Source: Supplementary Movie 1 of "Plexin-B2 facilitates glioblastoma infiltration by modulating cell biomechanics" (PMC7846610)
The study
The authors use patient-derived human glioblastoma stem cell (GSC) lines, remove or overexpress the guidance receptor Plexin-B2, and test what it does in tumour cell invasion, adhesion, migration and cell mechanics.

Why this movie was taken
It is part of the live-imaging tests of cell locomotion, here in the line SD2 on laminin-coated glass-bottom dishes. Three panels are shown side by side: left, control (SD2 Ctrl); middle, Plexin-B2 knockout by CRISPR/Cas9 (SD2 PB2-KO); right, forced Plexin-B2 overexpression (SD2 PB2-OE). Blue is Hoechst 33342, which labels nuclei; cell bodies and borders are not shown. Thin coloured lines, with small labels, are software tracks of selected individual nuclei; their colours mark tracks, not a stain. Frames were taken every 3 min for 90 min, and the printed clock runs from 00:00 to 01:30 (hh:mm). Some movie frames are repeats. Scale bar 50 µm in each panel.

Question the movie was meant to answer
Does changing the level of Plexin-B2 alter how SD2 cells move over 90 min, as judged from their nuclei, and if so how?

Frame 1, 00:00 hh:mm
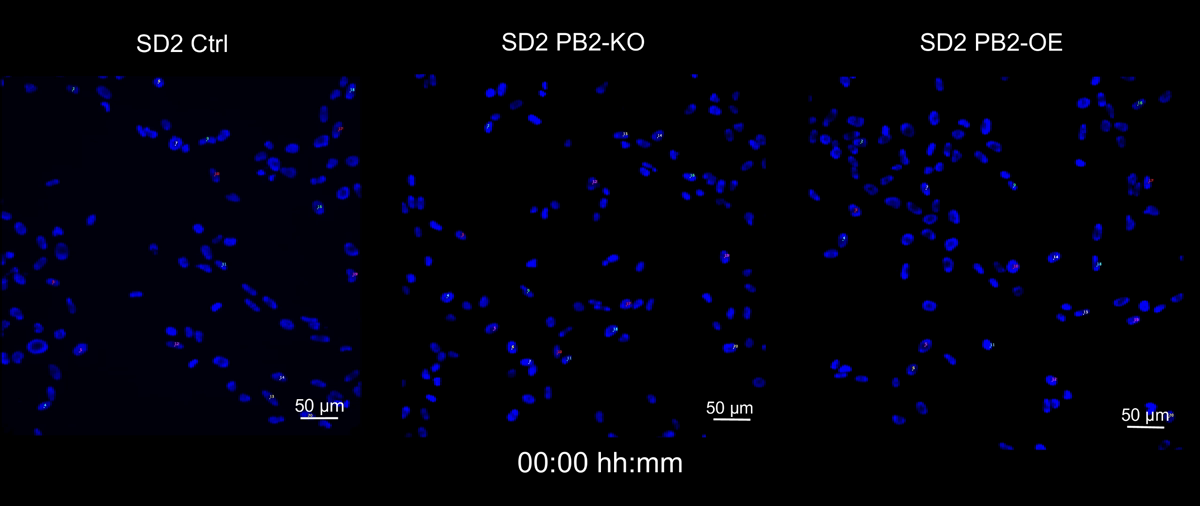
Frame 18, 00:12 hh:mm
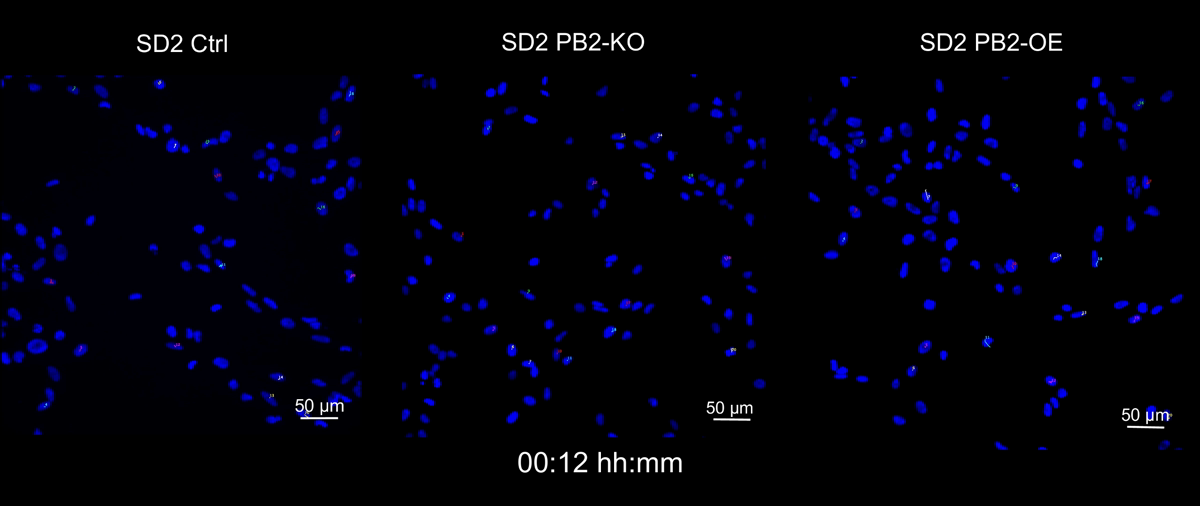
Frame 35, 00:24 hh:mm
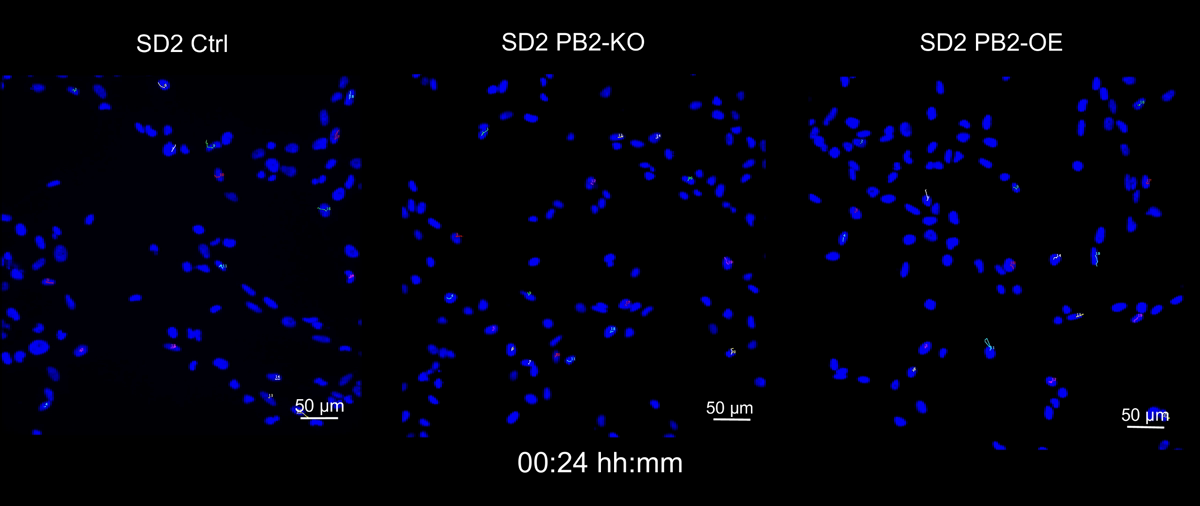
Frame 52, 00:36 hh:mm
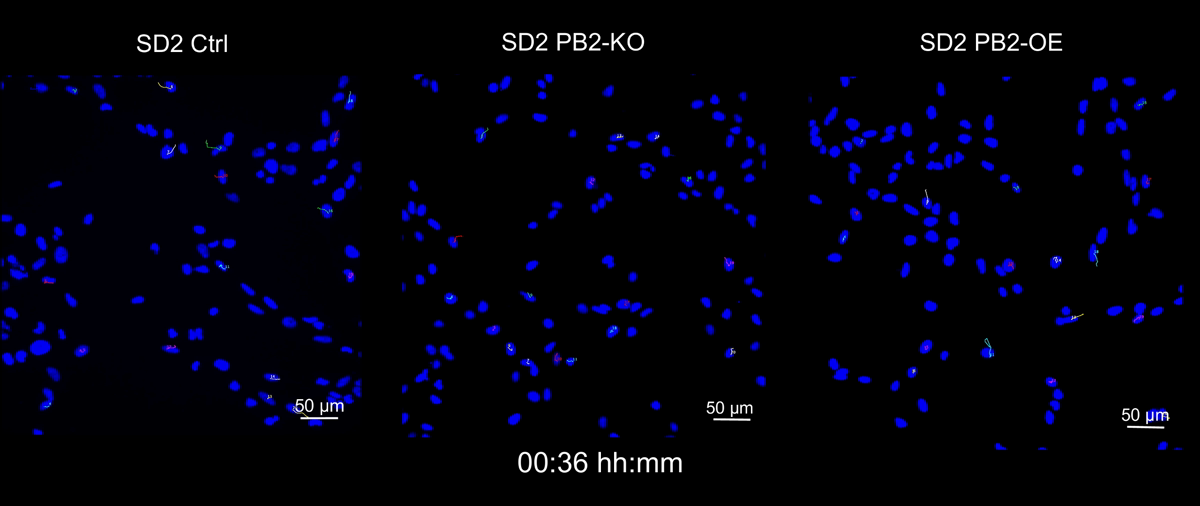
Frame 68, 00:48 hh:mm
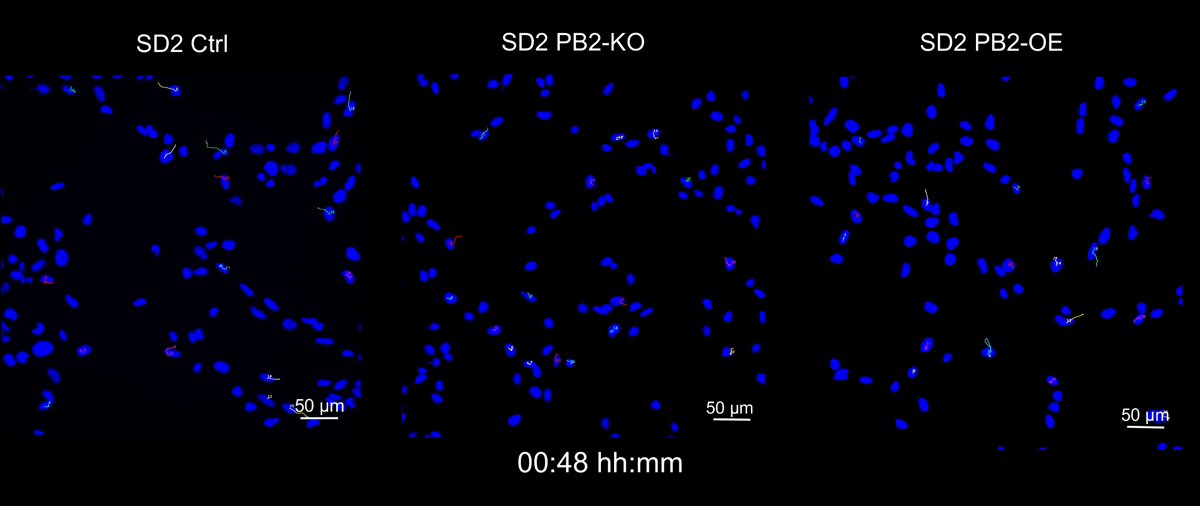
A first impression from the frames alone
Nuclei are smaller in cells without Plexin-B2. Seen: knockout nuclei are about 30% smaller in projected area from the first to the last frame, so this is a standing property of the population. Established: nuclear projected area rises with cell spreading, perinuclear actin tension, DNA content and nuclear softness. Inference: a receptor that tunes contractility could set how strongly the nucleus is flattened, and a smaller or taller nucleus would be easier cargo. Clonal ploidy differences or different display scaling are the main alternatives.

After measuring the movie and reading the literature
Smaller nuclei without Plexin-B2 in one line
In the single SD2 field shown, nuclei of tumour cells lacking Plexin-B2 cover about 20–25% less area than control nuclei throughout the 90 minutes, but this is not seen in the second patient line, and the same laboratory has already reported smaller nuclei in Plexin-B2-null human embryonic stem cells.

A nucleus spreads and flattens when its cell is well spread and actin cables press on it, so a receptor that tunes contractility could plausibly alter nuclear footprint (established knowledge). The tests that this needs (a second SD2 well, rescue, nuclear height and DNA content) cannot be run on these files, and the one available replication, SD3, does not support a general effect.

What is seen is solid but narrow: one SD2 field per genotype. Scale bars and field widths match between control and knockout. Outlining each isolated nucleus at half of its own brightness gives medians of 178 µm² in control (n=44), 134 in knockout (n=56) and 195 with overexpression (n=45) at 90 min; knockout/control is 0.74–0.85 at six of six times. Including split touching nuclei gives 0.80 (interval 0.70–0.88; 87 versus 82 nuclei). Changing display gain or blur, matching crowding or comparing quadrants does not remove it. A strict threshold on the dim first frame did miss it (1.02). Overexpressing cells do not differ reliably from control once field width is equalised (1.05).

Attribution to Plexin-B2 is untested. In the only other movie with labelled nuclei, SD3, knockout nuclei are not smaller (1.09, interval 0.87–1.36), and cruder measures there point the other way. DAPI panels of SD2 in Fig. 5d show no obvious shrinkage by eye, and the authors report no apparent morphology difference for SD2 knockout cells on laminin. Membrane-labelled objects are smaller in knockout in both lines, though single cells and clusters are mixed; as SD3 shares this without small nuclei, spreading alone is not a sufficient account. Knockout does not visibly lower pMLC2 in SD2.

DNA content is not excluded. At the first frame integrated Hoechst is lower in knockout nuclei and brightness is hardly raised, whereas equal DNA under a smaller projection should look brighter. Dye uptake and display gain are uncontrolled, so this is a hint. A single aberrant clone is less likely, because the supplement describes SD2 knockouts as a polyclonal population line; that this line was filmed is inference.

I found no nuclear size in the source paper. The same laboratory states in a later 2021 paper, opened at those passages, that PLXNB2-null human embryonic stem cells have smaller nuclei and overexpressing cells larger ones. What remains new is one SD2 field, with no repeat in SD3 and no overexpression effect. I score it low: real in this field, cause and mechanism undetermined, essentially anticipated.

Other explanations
1. Well, culture or field effect unrelated to the gene (seeding, spreading, stress, selection): about 0.35. For: one field per genotype, no repeat in SD3, Fig. 5d not obviously different. Against: uniform across quadrants and densities, but between-field variation could not be measured.
2. DNA content, cell-cycle or ploidy mix: about 0.2. For: at frame 1, with no plateau above 240, integrated Hoechst is lower in KO (19.2k vs 23.0k Ctrl and 28.2k OE) and plateau brightness is only about 5% higher, not the roughly 30% expected if equal DNA sat under a smaller projection. Against: growth curves not different; the supplement describes SD2 KO as a polyclonal population line, so a single aberrant clone is less likely. Hoechst uptake and display gain are uncontrolled, so this test is weak in both directions.
3. Display scaling, threshold, blur or unequal magnification: about 0.05; largely excluded.
4. Crowding within the field: not supported (3 of 3 density bins).

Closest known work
PMC8517024 (opened at the matching passages; its Fig. S3b not viewed) is the nearest: same group, PLXNB2 KO hESCs have smaller nuclei and OE cells more stretched, larger nuclei than WT, discussed by the authors with cytoskeleton configuration. Same: receptor and direction for KO. Differs: hESC colonies, not glioblastoma stem cells on laminin; OE nuclei larger there, not clearly larger here; KO cell size comparable there. Left as new: one SD2 field, with no effect in one SD3 field and none of OE.
PMC12458310 (opened at matching passages): Plexin-B2-null neural differentiation, higher lamin A/C in KO; no nuclear area statement found in those passages.
PMC4177564 (abstract only): nuclear geometry follows cell spreading in mesenchymal stem cells.
PMC5974301 (abstract only): loss of perinuclear actin cables raises nuclear height.
PMC5117210 (abstract only): Plexin-B2 in Rnd3-induced rounding.

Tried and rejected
Level-100 threshold and local half-maximum failed on frame 1 (K/C 1.02 and 0.90), where nuclei are dim and ring-like; replaced by a per-nucleus half-plateau outline.
SD3 gave several ratios in the opposite direction: isolated nuclei 1.26, p=0.01 at 90 min (27 KO vs 35 Ctrl); fixed thresholds 1.22–1.25, p about 0.03 at 90 min, and 1.59 and 1.53 at frame 1 with level 100 and local half-maximum; after splitting, 1.16 at frame 18 (00:12), p=0.006 but CI 0.90–1.43, and 1.09, p=0.14 at 90 min. Touching nuclei contaminate these, so I claim neither an opposite effect nor a repeat; all count against a general shrinkage.
OE nuclei looked larger than control with isolated nuclei (1.09–1.21, p=0.003–0.35), but not after equal-field scaling of all nuclei (1.05).
Apparent growth of nuclei over 90 min was set aside as confounded by rising Hoechst signal. A first CellMask run returned nothing and was repeated. Fig. 5d nuclei were judged by eye only.

